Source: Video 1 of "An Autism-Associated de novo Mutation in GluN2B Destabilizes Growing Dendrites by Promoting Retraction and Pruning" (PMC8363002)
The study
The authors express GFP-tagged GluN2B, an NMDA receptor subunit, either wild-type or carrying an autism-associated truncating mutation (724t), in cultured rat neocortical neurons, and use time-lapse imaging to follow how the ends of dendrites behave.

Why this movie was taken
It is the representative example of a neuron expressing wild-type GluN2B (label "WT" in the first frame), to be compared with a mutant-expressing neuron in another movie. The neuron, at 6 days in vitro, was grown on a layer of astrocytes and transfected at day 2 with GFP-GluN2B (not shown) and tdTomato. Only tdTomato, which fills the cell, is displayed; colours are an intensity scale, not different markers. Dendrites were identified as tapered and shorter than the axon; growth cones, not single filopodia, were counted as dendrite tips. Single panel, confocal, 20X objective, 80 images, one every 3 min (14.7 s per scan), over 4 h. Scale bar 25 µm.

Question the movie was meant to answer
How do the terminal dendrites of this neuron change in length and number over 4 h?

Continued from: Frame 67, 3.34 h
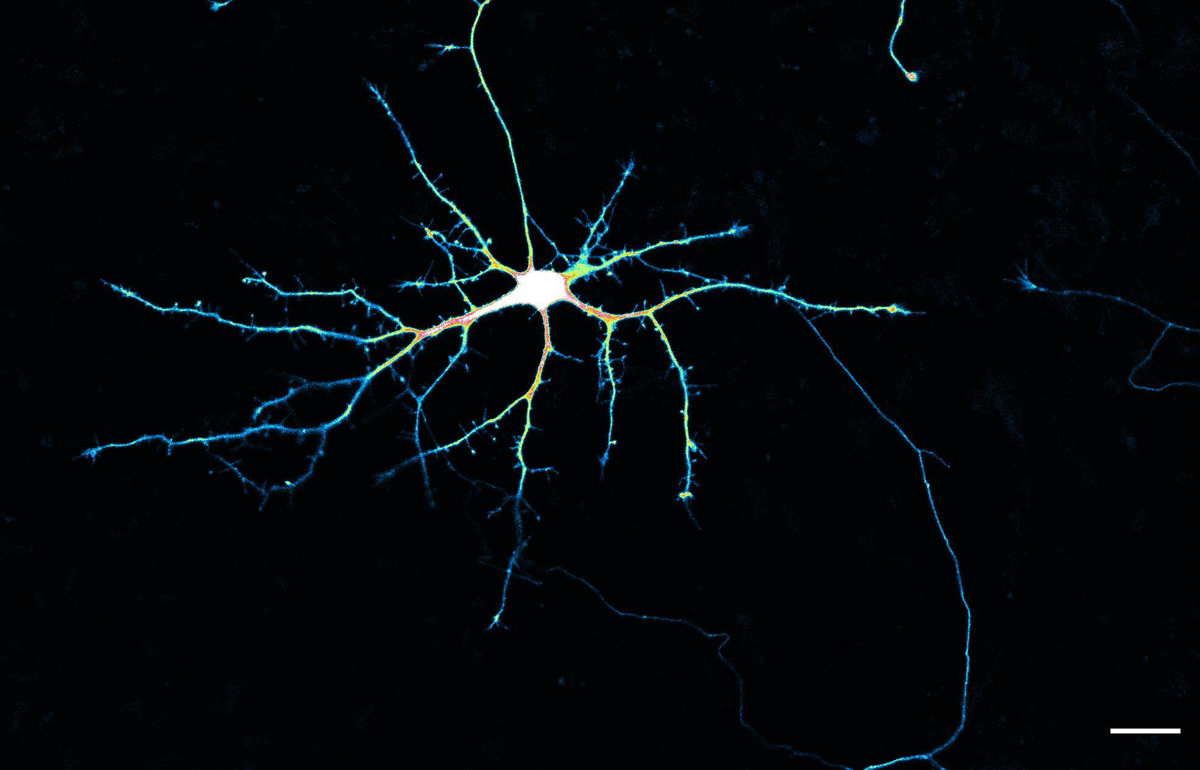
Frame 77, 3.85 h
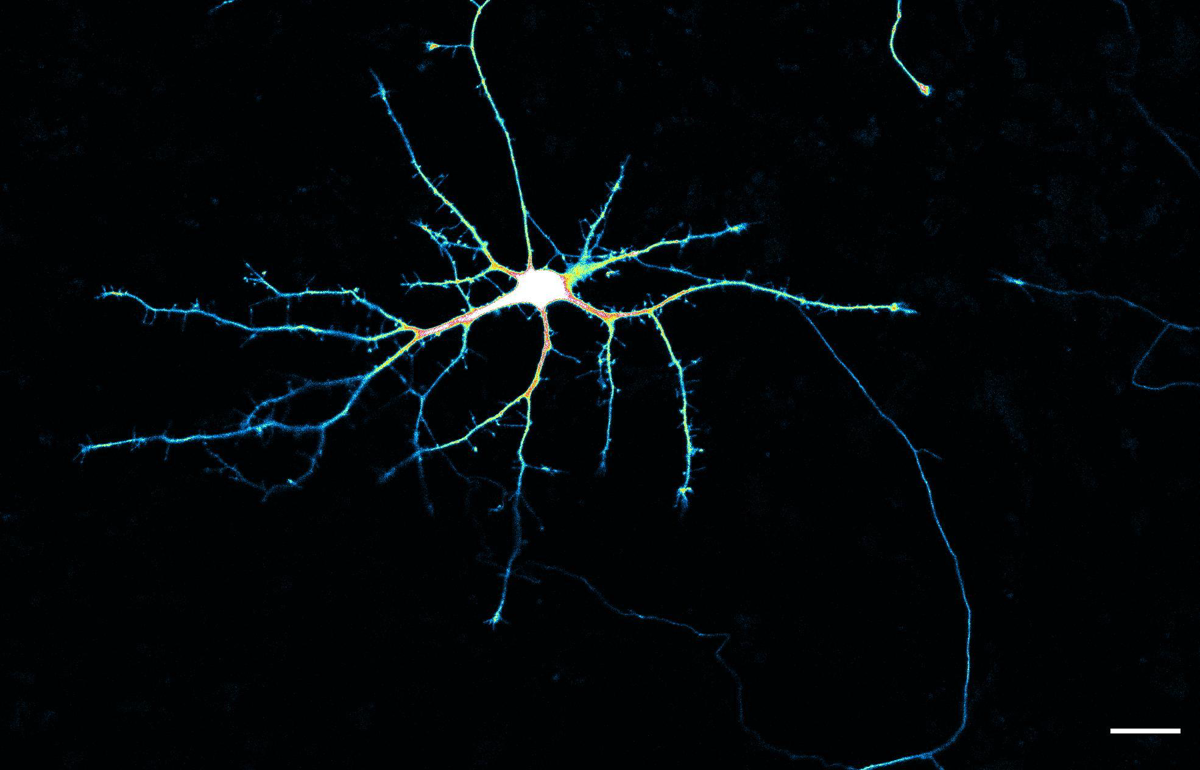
The neuron has entered a quieter phase: most dendrites hold the length they had reached, while filopodia and growth cones keep turning over. The dendrite reaching up and left from the soma keeps its recent extension, and the descending branch at the crossing regains about 3 to 4 µm. The rightward dendrite's fine leading tip shortens and thickens, so it adds little lasting length.

The two recent side branches, left of the soma and on the central dendrite, also hold, which makes them more convincing additions. The short upper left branch advances about 5 µm early and keeps about half of it. One dim lower left branch grows about 7 µm until it overlaps the lowest left dendrite. The retreating sister of the steep, short dendrite can no longer be followed beyond its base after about 3.6 h, so it is probably lost, unless it has merged alongside its partner.

The side process on the tall ascending process persists and gains a swollen, growth cone-like tip. The far-right axon-like tip and the growth cone entering from above each advance by about 5 to 8 µm.

Across nearly four hours, most established terminal dendrites remain, with a few gained and a few lost or nearly so. This wild-type cell therefore remodels in both directions, but it alone cannot show GluN2B's contribution.

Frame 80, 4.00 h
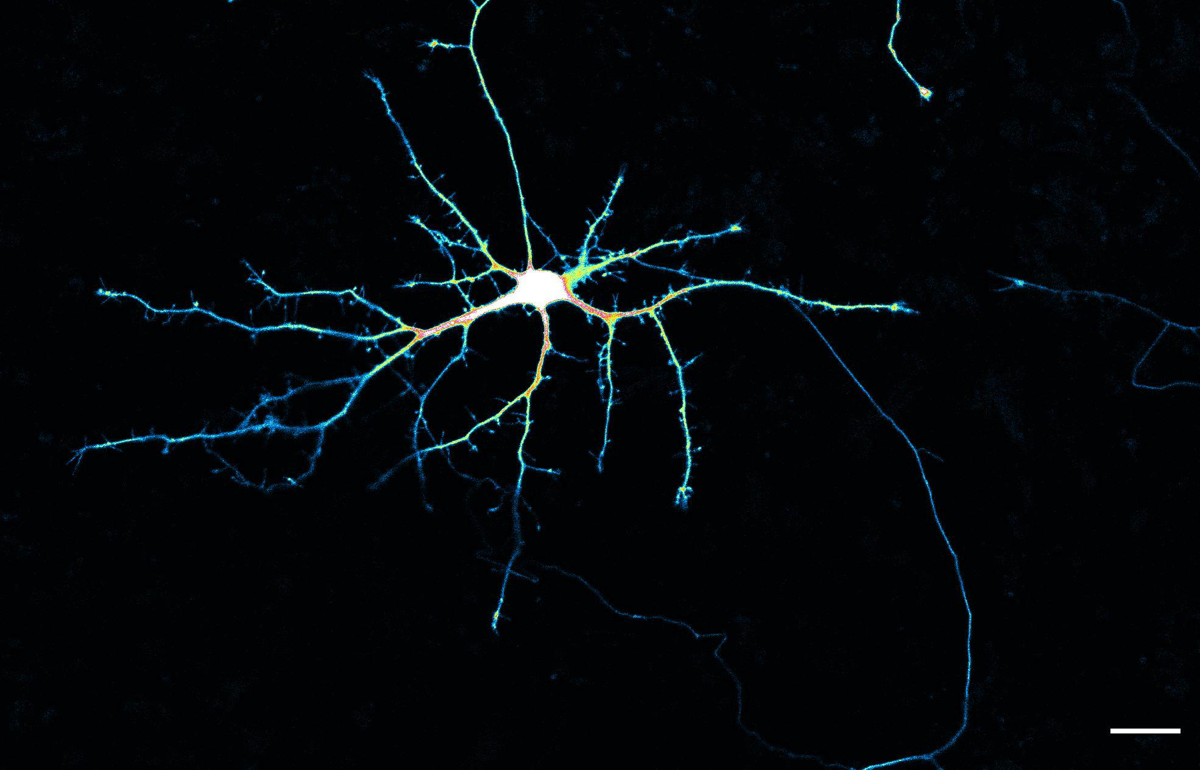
The neuron ends the recording still in its quiet phase, with the last nine minutes spent turning over growth cones rather than changing arbor length or dendrite number. The central descending dendrite folds its fanned growth cone into a compact tip without losing ground, and the upper right dendrite also compacts and slips back about 3 µm. The steep, short dendrite loses roughly 4 µm, while the branch reaching left from the central dendrite edges forward by a similar amount. The lowest left dendrite mainly sends out forked filopodia, probably actin probing that has not yet become shaft.

The young side branches left of the soma, on the central dendrite and on the tall ascending process all persist, the first two for about an hour or more.

Over four hours, this wild-type cell lengthened some dendrites, notably the one reaching up and left and the branch reaching left from the central dendrite, while others oscillated or lost length. It probably added two terminal branches, while the steep sister branch and one dim lower left branch were lost or reduced to stubs. Whether GluN2B signalling sets this balance requires the mutant comparison.

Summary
This young cortical neuron shapes its arbor tip by tip: actin-driven filopodia and growth cones probe within minutes, and only some advances become shaft, presumably when microtubules follow. From 0 to 0.3 h, growth cones mostly spread and folded without lasting gain. By 0.81 h the dendrite reaching up and left from the soma had begun a stepwise extension that totalled roughly 30 µm by 4.00 h. The central descending dendrite gained roughly 25 µm through repeated probing, and the two branches crossing below and left of the soma lengthened by about 20 µm each, mainly between 1.6 and 2.8 h. Meanwhile, the long descending dendrite on the right recovered by 1.32 h, then withdrew and ended about 17 µm shorter; the shorter upper-left branch lost a similar amount, mostly between 0.4 and 1.1 h. From about 2.4 h, new side branches appeared or strengthened. Growth was again prominent around 3.1 to 3.3 h, before a quieter finish. tdTomato shows these shape changes, not the GluN2B or calcium signalling that may influence them.

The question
Largely answered for this cell. Several terminal dendrites lengthened, some shortened and others changed little, with growth apparently outweighing loss among the tips that can be followed; the intermediate frames show reversals that the endpoints hide. Number changed little because gains and losses roughly matched. Probable gains are a branch left of the soma, about 20 µm long and tipped by a growth cone around 3.04 h, and a side branch on the central descending dendrite, about 13 µm long with a swollen end. Probable losses are one of two steep sister branches right of the soma, which faded back from about 1.1 h and was untraceable after about 3.6 h, and a dim lower left branch that shrank from about 24 to 8 µm. The exact count remains uncertain, since dim and overlapping branches are hard to follow in one focal plane. In neonatal mouse cortex too, dendrite tips appear and vanish at similar rates while their total hardly changes over 8 h (PMC10630926). One cell cannot establish GluN2B's role.

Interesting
First, the crossing branches appeared to touch from the start, passed each other by 1.82 h and kept growing. Protocadherins mediate self-avoidance in starburst and Purkinje dendrites (PMC7688460), so it may be weak here, or the branches may lie at different depths; I am confident of the crossing, less of contact. Three-dimensional imaging with a membrane label, then protocadherin perturbation, would test this.

Second, the axon-like process on the right lost two side branches while the parent persisted. The short one withdrew all its 15 µm by about 0.8 h; the long one withdrew by 40 µm or more, leaving a stub by 4.00 h. Both began retracting within minutes of each other. I am confident of the retractions, which suggest pruning within one process; an axon marker plus live microtubule and myosin imaging could confirm its identity and mechanism.

Third, a thin process seems to leave the tall ascending process, run along two dendrites, loop around and return beneath the arbor, where a fine bulb-tipped process grew about 12 µm from the central dendrite after 1.4 h. It may be an axon meeting its own dendrites, making the tall process's new side branch a possible collateral. I am unsure, because the loop reaches the field edge. Wider-field tracing with ankyrin-G and MAP2 staining, then synaptic markers and autaptic recordings, would test it.

